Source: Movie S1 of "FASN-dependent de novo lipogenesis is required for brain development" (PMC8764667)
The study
The authors delete or inhibit FASN, the enzyme that makes fatty acids from glucose, in embryonic mouse cortex and in forebrain organoids grown from human embryonic stem cells (H9), and examine neural progenitors.

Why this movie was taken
It is the control for live imaging of FASN deletion in organoids. A 30-day-old organoid was co-electroporated with non-targeting (NT) CRISPR guide RNA and a GFP plasmid (pMax-GFP), targeting cells lining ventricle-like regions. One cortical unit is shown. GFP marks electroporated cells; the single panel shows signal dark on white, presumably inverted GFP fluorescence. Red arrowheads point toward radial glia processes of electroporated progenitors. A title card comes first. Time zero is 24 h after electroporation; 26 h of imaging, 13 frames, 2 h each, with the clock printed in hours. Scale bar 50 µm. The companion Movie S2 uses FASN-targeting guides.

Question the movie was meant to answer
What do the radial processes of control-electroporated progenitors look like, and what, if anything, happens to them over 26 h?

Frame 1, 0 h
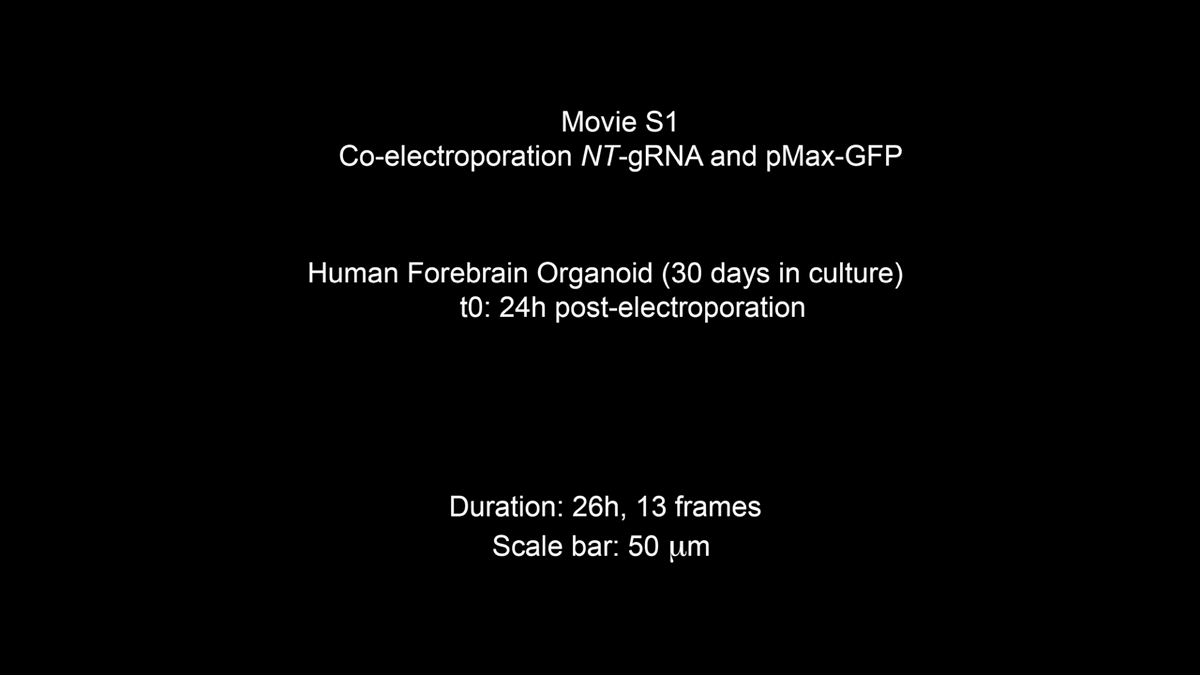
A cortical unit in a 30-day forebrain organoid is a small neuroepithelium wrapped around a ventricle-like lumen. Its main progenitors, the radial glia, normally anchor an apical endfoot at the lumen through adherens junctions and send a long basal process outward. In developing cortex, that polarity positions the nucleus as it shuttles with the cell cycle, helps govern how daughters inherit fate, and gives newborn neurons a track to migrate along. Maintaining so much plasma membrane takes lipid, and FASN supplies fatty acids built from glucose-derived carbon, so losing it could plausibly affect process shape or polarity. Here the guides are non-targeting, so FASN should stay intact, and the movie tests what radial processes do after electroporation, GFP expression and imaging alone. GFP fills the cytoplasm and so reports the shape of electroporated cells and any daughters that inherit it, while their unlabelled neighbours stay invisible.

This opening frame is only the title card, so it shows no cells and says nothing yet about their state. It places time zero 24 h after electroporation, by which point progenitors that took up plasmid at the lumen have probably made enough GFP to reveal their processes, and some may already have divided.

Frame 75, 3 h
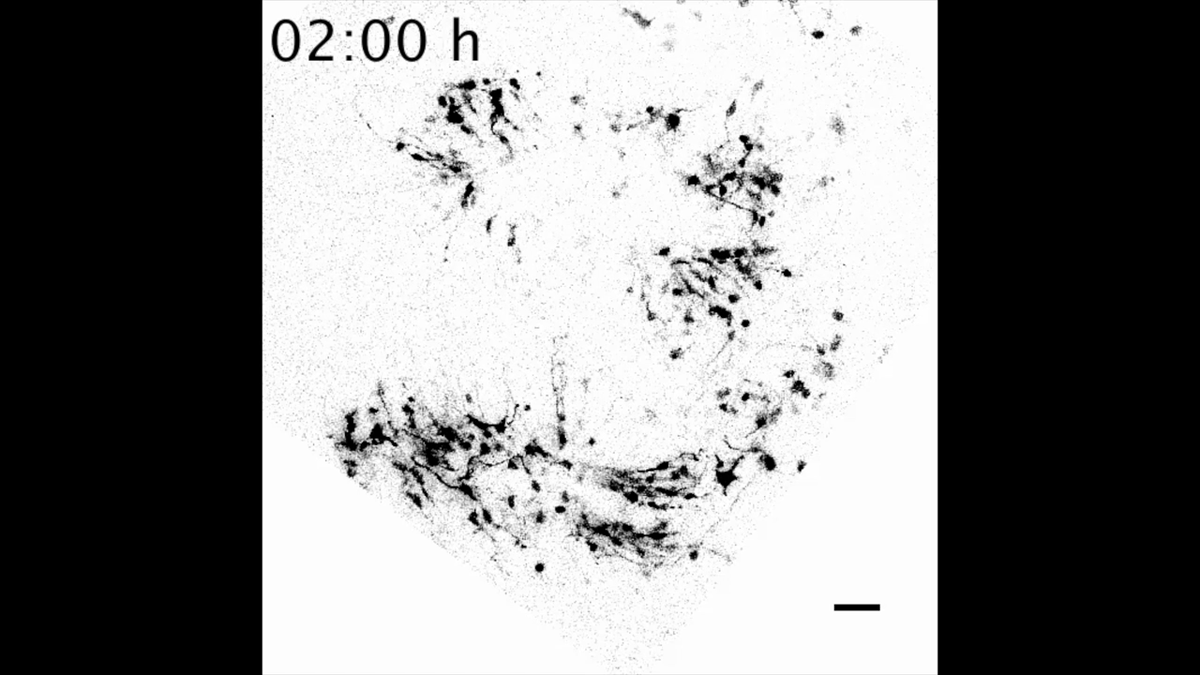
By 2 h on the movie's clock, about 26 h after electroporation, many progenitors have made enough GFP to fill their somata and fine processes. This is the first view of the cells, so it sets a baseline rather than showing change. Labelled cells form separate patches around a large, mostly unlabelled centre, as expected if plasmid entered only some stretches of the neuroepithelium. Within several patches, elongated cells lie side by side with thin processes running in parallel, a sign of shared radial polarity. One slender pair of fibres extends roughly 100 µm toward the centre from a small soma, consistent with radial glia.

The population is already mixed: some cells are rounded with no visible process, while others are thick and branched. These could be dividing progenitors, newborn neurons or stressed cells; shape alone cannot decide. Whether the centre is lumen or unlabelled tissue is also unclear, so I can't yet call these processes apical or basal.

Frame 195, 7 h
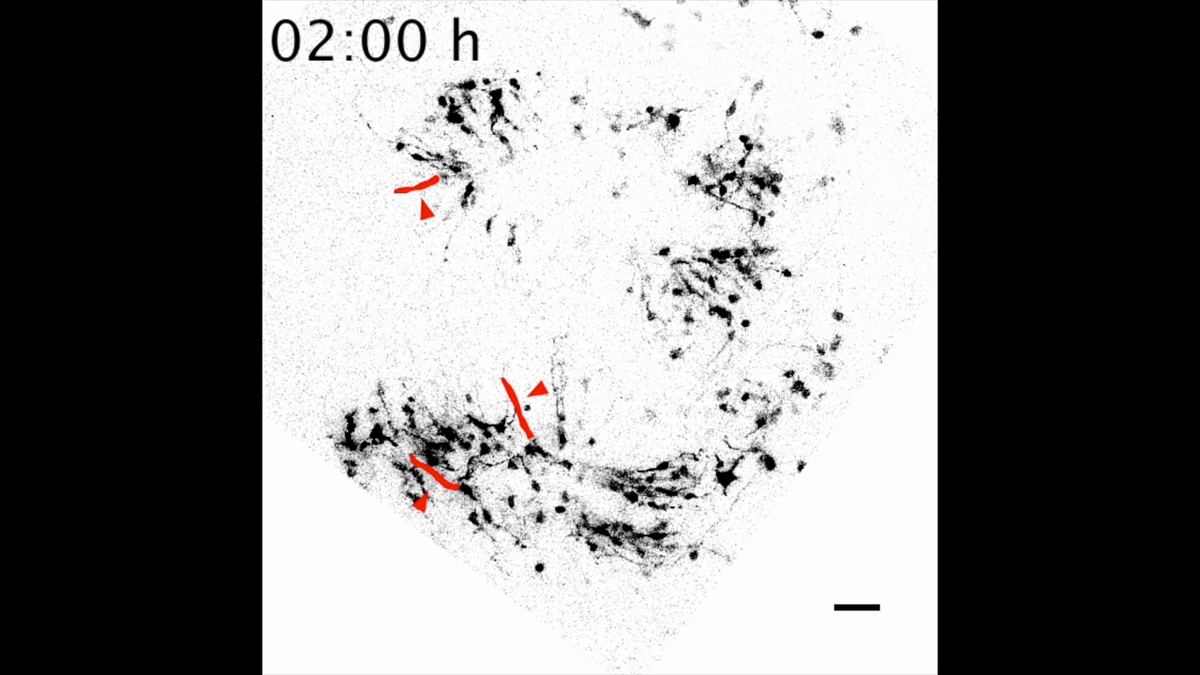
No biological time has passed: the clock still reads 02:00 h and every GFP-filled soma and fibre is where it was. This is one time point held still while the authors trace three processes they assign to radial glia, so it says nothing yet about growth, retraction or stability.

The traces do set a baseline. Each progenitor is credited with one long, unbranched, gently curved process, roughly 55 to 75 µm, as expected of a cell keeping a polarized extension through the neuroepithelium. One was plainly visible beforehand, running from a bright soma in the dense lower patch. The other two hardly rise above background along their traced paths, probably because thin fibres hold little GFP or leave the imaged plane, so for them the trace is the authors' reading rather than something this time point shows.

Their directions differ: one points toward the unlabelled centre, another away from it, and the third obliquely. The centre therefore can't be assumed to be a single shared lumen, and which ends are apical remains open. The test is whether these processes persist.

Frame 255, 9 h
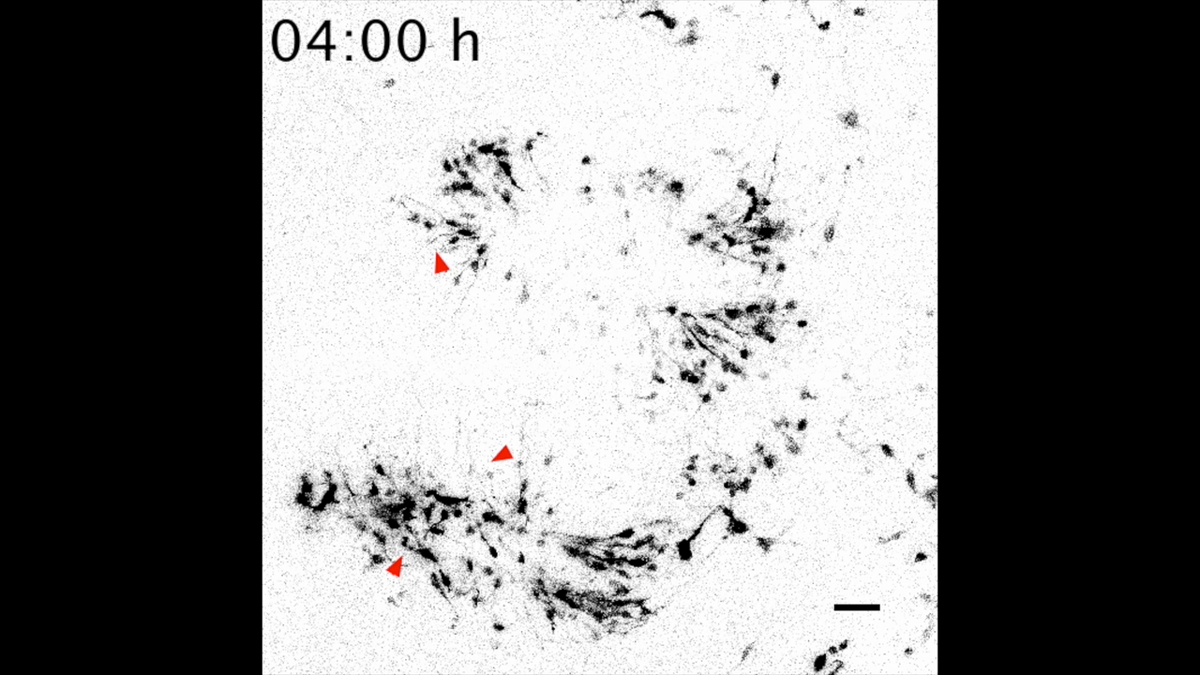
The progenitor patches keep their shape and radial order over these two hours, so the epithelium is holding its architecture. Nearly every patch shifts the same way with a slight rotation, which reads as whole-tissue drift and tilt, not migration.

Allowing for that, the slender fibre pair still runs roughly 100 µm from its small soma, though fainter, and its tip still bends sharply sideways as it did at 02:00. Near the arrowhead beside it, thin fibres remain where the traced process should lie; the lower traced cell keeps only a short visible stretch, and the upper process is uncertain. Fading could mean retraction, but slight tilt out of the imaged plane is as likely.

Processes in one flank patch now fan outward from a narrow point facing the centre, hinting at apical convergence there.

Shape change is clearest in the stout branched cell: it has fewer short branches and a thick link to a neighbour. It is perhaps polarizing, probably through cytoskeletal rearrangement, though a tilted view could also hide branches and its identity is unclear.

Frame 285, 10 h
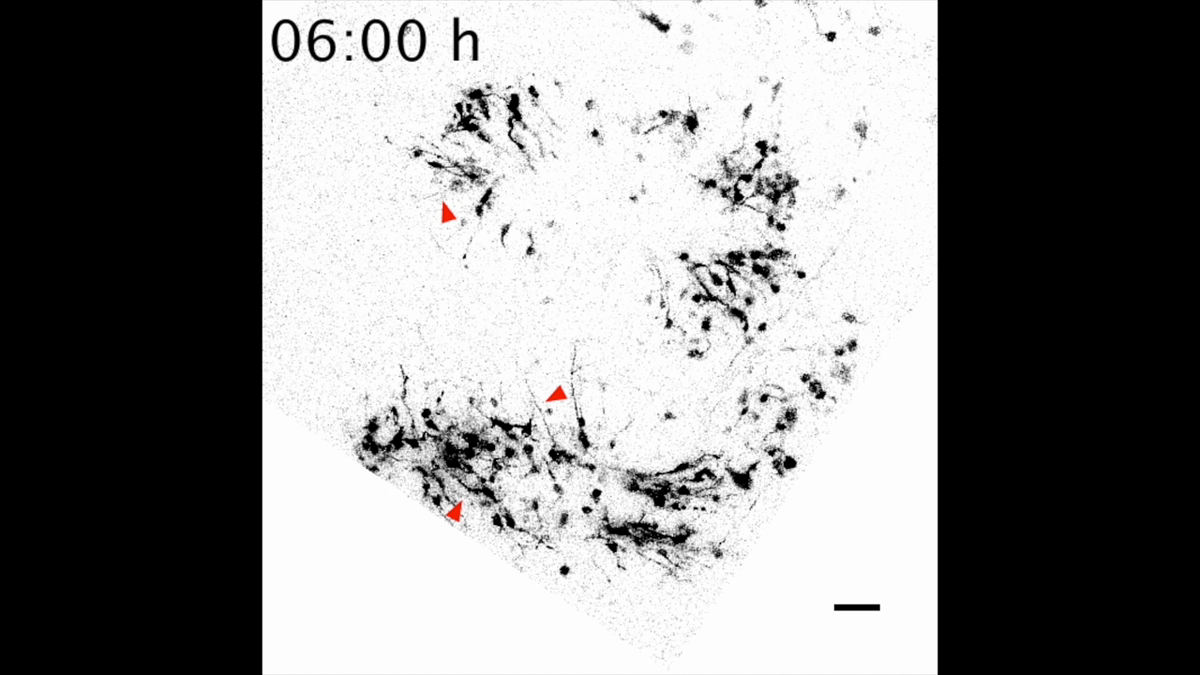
Control radial glia are keeping their long processes, and the fading at 04:00 now reads mainly as imaging depth rather than retraction. The unit looks more like it did at 02:00 than at 04:00. One strand of the slender pair is crisp again, still reaching about 100 µm from its soma, with only a short side piece left of the second; the two strands may always have been one fibre folded or seen twice. A thin fibre has reappeared beside the neighbouring arrowhead. The lower marked cell shows a longer stretch of its process; the upper one stays uncertain. Recovery of several fibres at once fits a shifted focal plane better than synchronized regrowth.

The same reading covers the cells that seemed to remodel. The stout cell is star-shaped again and its thick link to the neighbour is no longer visible, which weakens my suggestion of polarization; the link may have been a transient contact or overlap. The flank fan also returns to the curved processes and rounded somata it had at 02:00. True rounding for division is possible, but no division is resolved.

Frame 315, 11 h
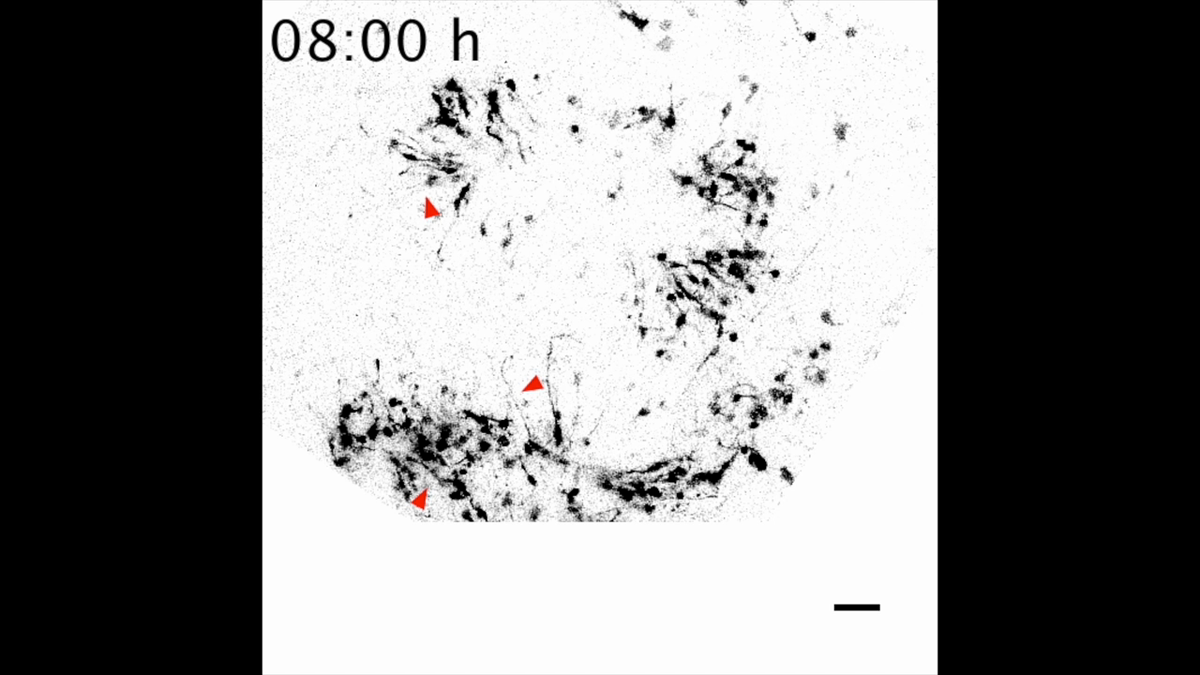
Control radial glia are still keeping their long processes, and their thin distal ends hold a bent shape. The slender process stays continuous from its soma, and beyond about 100 µm a fine segment of roughly 30 µm turns sharply sideways. A shorter, fainter piece of that bend was already there at 02:00 and 04:00, so it is probably a standing turn in the fibre that has come back into the imaged plane, not a newly grown tip. The fibre at the arrowhead beside it also curls at its tip, in the same direction, which could reflect a shared constraint in the surrounding tissue. Neither soma has lost its process, which argues against retraction.

The stout branched cell has become more spindle-shaped and again reaches its neighbour through a tapering process. That revives the polarization idea I downgraded at 06:00, although contact alone doesn't show migration or a shared lineage.

Both fans are nearly unchanged over these two hours, so the epithelium is holding its order. Cells missing along the lower edge were cropped out, not lost.

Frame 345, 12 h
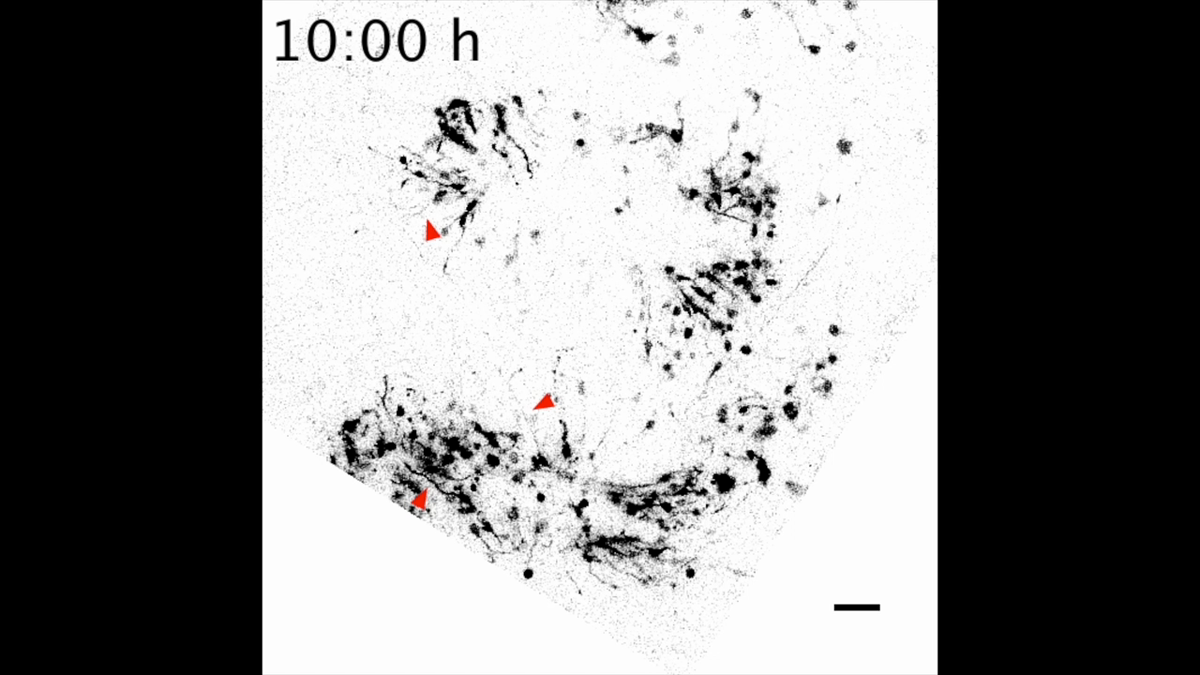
The slender radial glial process is losing its even calibre, the first change here that could be early breakdown rather than bending. At 08:00 its shaft ran unbroken from the soma; now it has a thicker stub of about 35 µm ending in a small swelling, then a gap and a row of GFP-filled beads along the old path. The sideways tip is still in place, so the process has not shortened from its end. The fibre at the arrowhead likewise keeps a faint base and its curled tip but loses its middle. Beading could reflect a constricting, stressed process or cytoplasm pooling in varicosities, which healthy basal processes also have (PMC11479994), but tilt out of plane could also break up a thin fibre, as at 04:00.

The stout cell has rounded up and lost its broad taper to its neighbour, which weakens the polarization idea again. Mitotic rounding or stress would both fit; I see no division. Most patches keep their order, and the lower marked cell now shows its process unbroken over roughly 70 µm, the clearest since 02:00.

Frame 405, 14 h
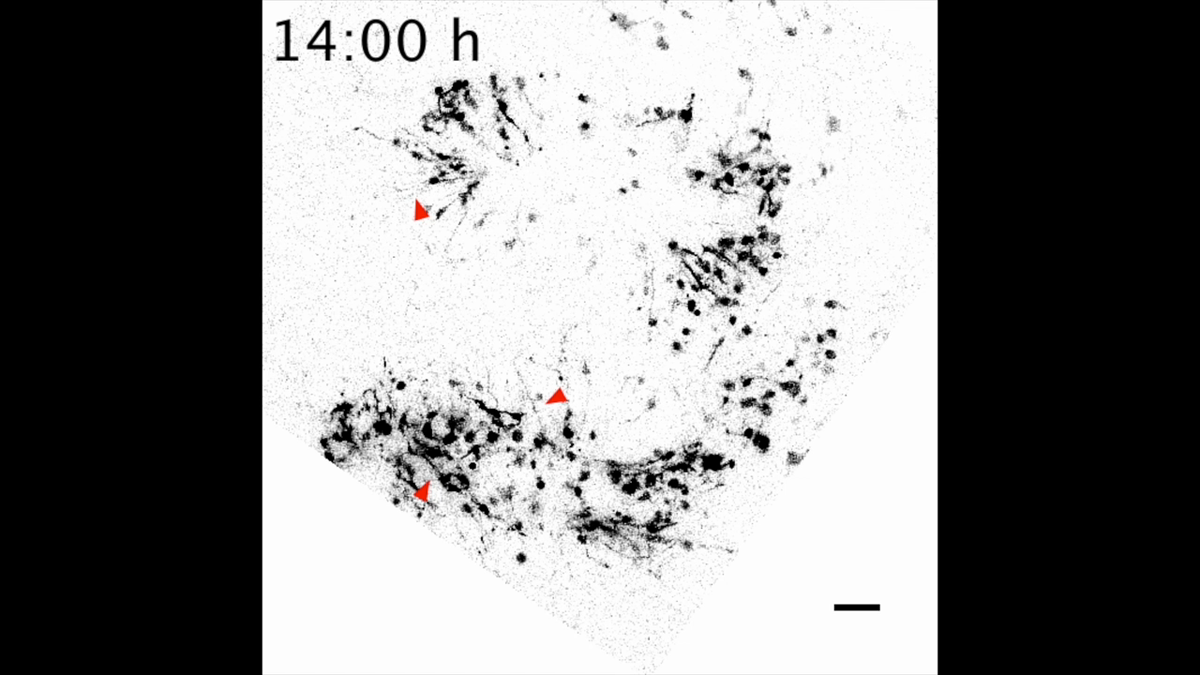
Two processes now seem to be failing. Above a rounder soma, the slender radial glial process keeps a solid stub of only about 20-25 µm at 14:00, with faint beads and a trace of the sideways tip along the old path, so this isn't simple retraction from the tip. The arrowhead overlies part of the gap, so the stub's true end is uncertain. In the upper patch, a neighbouring thick process, smooth over about 60 µm at 12:00, turns thin and beaded by 14:00. Local breakdown or thinning is possible in both. The fibre at the central arrowhead, however, is again partly traceable across its missing middle, so at least that gap was probably depth or weak GFP.

The lower marked cell shows less of its process, and its soma region becomes a ring-like outline, through remodelling or exposure of a different plane. Both fans keep their parallel or convergent processes across the interval, so radial order holds around the failing cells.

The stout cell, at the end of the lower bundle, tapers toward it again by 12:00 with no daughters resolved, leaving mitotic rounding unsupported.

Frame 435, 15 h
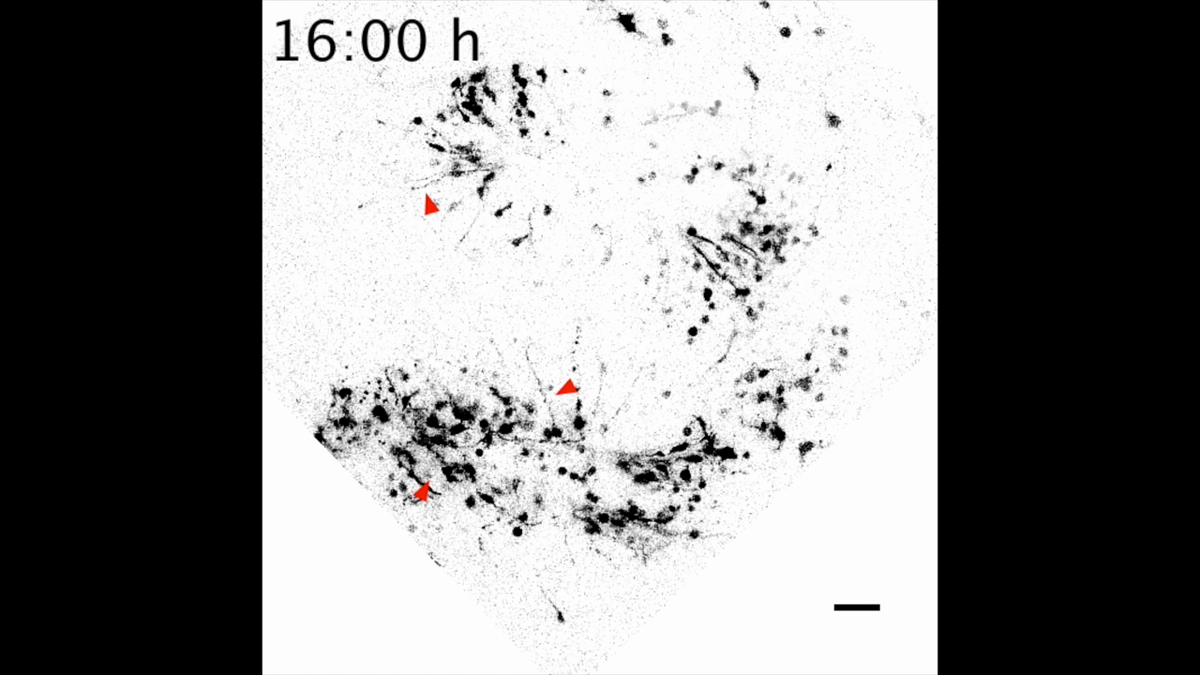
Neighbouring radial glia now behave differently, which suggests that some processes are really breaking up. The fibre at the central arrowhead runs almost unbroken for about 90 µm from a pair of touching somata to its curved tip, and other fine fibres appear alongside it. Yet the adjacent cell has only a short stub of about 20-25 µm and then separate GFP-filled beads reaching near its earlier length. In the upper patch, the thick process that was beaded at 14:00 is now a row of rounded bodies, while the fan beside it stays sharp. Because each has a sharp neighbour, tilt out of plane explains this less well than before. Cytoskeletal failure or cytoplasm pooling between constrictions would fit, but I can't tell whether membrane still joins the beads.

The lower marked cell keeps its ring-like outline without a clear process; the long fibre just under its arrowhead belongs to another cell. Fine fibres are clearer at the upper arrowhead. The stout cell region bears a thick branch of roughly 35 µm, through outgrowth or overlap. The paired somata may be sisters, but no division is visible.

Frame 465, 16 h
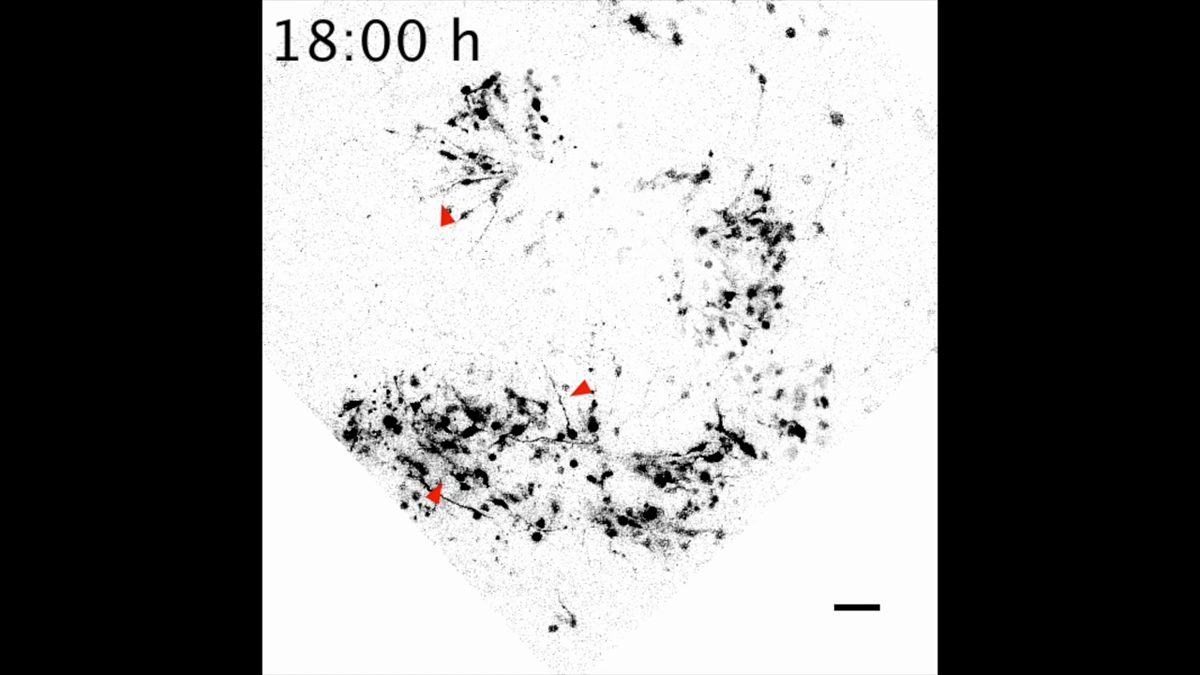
The slender radial glial process keeps breaking down while its neighbour stays attached, so the difference between them now spans two consecutive time points. The beaded cell retains a soma and a stub of about 25 µm, but the beads beyond are fewer, fainter and more scattered. That favours fragmentation over simple pooling of cytoplasm, though membrane too thin to detect could still bridge the gaps. The upper patch's broken process is likewise down to a few separate bodies, and the outer end of the lower patch holds many small round bodies where branched cells lay. The fibre at the central arrowhead is brighter near its base and clearly arises from one of the paired somata; its curved tip is no longer visible, through shortening or depth.

Both flank patches now lie about 75 µm closer to the lower bundles, having moved together as a block: tissue slippage or image reassembly, not cell migration. The flank fan's parallel processes fade to rounded somata in the same step, so that loss can't be read as biology.

The stout cell's branch runs into its elongated soma, making outgrowth more likely than overlap. The upper fan still converges toward one point, probably apical.

